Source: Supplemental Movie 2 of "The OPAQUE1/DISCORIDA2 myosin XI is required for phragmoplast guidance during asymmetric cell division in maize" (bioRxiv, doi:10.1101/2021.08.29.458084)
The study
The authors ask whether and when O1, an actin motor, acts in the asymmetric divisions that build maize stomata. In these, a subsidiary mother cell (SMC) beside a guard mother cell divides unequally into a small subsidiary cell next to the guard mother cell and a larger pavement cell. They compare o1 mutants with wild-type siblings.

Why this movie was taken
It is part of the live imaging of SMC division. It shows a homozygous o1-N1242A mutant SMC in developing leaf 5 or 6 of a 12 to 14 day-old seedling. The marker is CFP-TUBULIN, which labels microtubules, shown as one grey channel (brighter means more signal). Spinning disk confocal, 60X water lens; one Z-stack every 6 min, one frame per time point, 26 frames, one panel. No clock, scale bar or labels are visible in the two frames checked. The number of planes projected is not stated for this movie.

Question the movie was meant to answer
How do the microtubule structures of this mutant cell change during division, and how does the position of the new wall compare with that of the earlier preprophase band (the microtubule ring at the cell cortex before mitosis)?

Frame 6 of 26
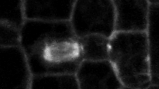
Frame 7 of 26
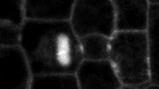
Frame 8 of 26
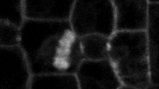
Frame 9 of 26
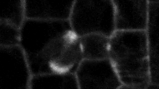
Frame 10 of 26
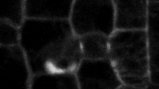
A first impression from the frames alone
The phragmoplast pivots when one edge is captured, swinging the other edge away from its site. Seen: in one interval the edge at the first band site moves toward the guard mother cell while the opposite edge moves slightly away from it, and the bar stays almost straight. In the study's wild-type movie both edges reach their sites in the matching interval. Inference: the phragmoplast may act as a stiff bar, so pulling one edge in levers the other out. O1 might be needed for simultaneous pulling on both edges, and the later detour could follow mechanically from this tilt. Unequal growth could give the same picture.

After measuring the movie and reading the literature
Tilting division apparatus in a maize myosin mutant
In one dividing maize cell lacking the myosin O1, the structure that builds the new wall turned by about 20 degrees within six minutes as one edge neared its correct site and the other moved slightly away, but these images cannot tell whether capture of the first edge caused the swing.

Untested first: the 6-min movie cannot show whether contact comes before the swing, and nothing here measures force, actin or correction by O1. The cause therefore cannot be told.

When a maize subsidiary mother cell divides, a disc-shaped phragmoplast expands to the ring left by the preprophase band. In this o1 cell the edge-on disc is nearly upright in frame 7 and tilted by 17 degrees in frame 8. The upper edge advances about 7-9 px and ends about 4 px from its band site; the lower edge moves 2-4 px the other way, depending on method, going from 15 to 19 px from its site. Drift is 0.4 px, and the central half turns as much as the whole. The observation is confirmed in 1 of 3 time-lapse movies, though the disc also lengthens by 20-30%.

The wild-type disc also turns about 10 degrees, but into line with its sites. One of its edges was near its site first, yet the other came in and was not levered out. In the mutant with a late, small defect both edges approach together and the disc bows. By eye, 3 of 4 severely misguided o1 cells and 0 of 2 correctly dividing ones show a straight tilt near contact. This fits a link between tilt and failure but comes from selected examples and does not show cause.

A stiff rod pulled at one end through uniform drag should move its near end, centre and far end as 4:1:-2. Axis-based measurements are close, row midlines less so. Against capture as the general cause, S8C is tilted from anaphase, S8D folds, and S10A is tilted though said not yet to have met the cortex, with unusual TAN1. Here too a small turn of the same sense, near the uncertainty, precedes contact. My preferred inference, about 45%, is that the far edge is not brought to its site in some o1 cells, so tilt persists or grows. The lever keeps about 25%, unequal growth 20%.

The paper already reports that one edge is correctly anchored while the rest becomes misguided, and Fig 3C displays the tilt. I found no angle measurement or lever model in what I read; the published version was not opened. Myosin VIII pulling is proposed elsewhere. What is left is a measured detail of a known defect. The decisive test is a 3-D series at seconds resolution in many o1 and wild-type cells: does tilt start before contact, does it predict misplacement, and does cutting the captured edge relax it?

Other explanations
1. One-sided pull on a stiff plate (the first reader's lever), about 25%. For: a free rod in uniform drag pulled at one end predicts near:centre:far of 4:1:-2; for +8.3 px this gives +2.1 and -4.2 px; observed centre +1.0 to +2.2, far -3 to -4.3 px by axis methods. The central half turns too. Tilt goes with severe misguidance in 3 of 4 o1 cells. Against: the row-midline far move is only about -1.8 px; the bar lengthens 20-30%; in wild type one edge was near its site first and the other was not levered out, though O1 could explain that; Movie 3 and S8D plates bow or fold, so stiffness is not general; S8C and S10A tilt before contact.
2. Unequal growth with microtubule turnover, about 20%. For: lengthening, and phragmoplast microtubules are known to renew within minutes, so even the turned centre may be rebuilt. Against: uniform turning of the centre in one interval is not the simplest product of edge growth.
3. Projection or focus effect, about 10%. For: depth not stated, one view. Against: large at all thresholds, walls nearly still, later wall displaced on the same side.

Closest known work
Nearest: source preprint 10.1101/2021.08.29.458084 (opened): same anchored edge and misguided remainder. Left as new: the angle and two-edge measurements in one cell and an untested lever idea. Its published version PMC10291028 (id from a reference list) was not opened, so novelty against it is unchecked. PMC4171706 (passages read): myosin VIII proposed to pull phragmoplast microtubules along actin; moss and tobacco; no lever or tilt passage found. PMC10291019 (passages read): commentary, repeats misguidance after initial contact. PMC11234383 (passages read): o1 and actin affect TAN1 recruitment at fusion sites. PMC13579333 (passages read): stronger o1 alleles, about 60% misoriented phragmoplasts, spindles similar to wild type. PMC6959978 (abstract opening only): telophase correction of division angle linked to daughter contact in mouse epidermis; similar geometry, unrelated machinery.

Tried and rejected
Drift as cause: rejected, about 0.4 px. End-bending alone: rejected, the central half turns. Row-midline slopes of the lower third: set aside because a tilted blunt bar biases its corner rows; the smaller outward move from that method (-1.8 px) is still reported. Spindle tilt as origin in this cell: not supported, anaphase lay within about 2 deg of the band line. Whole-figure turning from the distal haze: inconclusive; it moved 2-3 px up in frame 8 but back in frame 9, and the bar masks it. Rod-model fit as proof: rejected, too few independent numbers and method-dependent. Frame 6 at threshold 100 and frame 9 angles: ignored, segmentation broke.

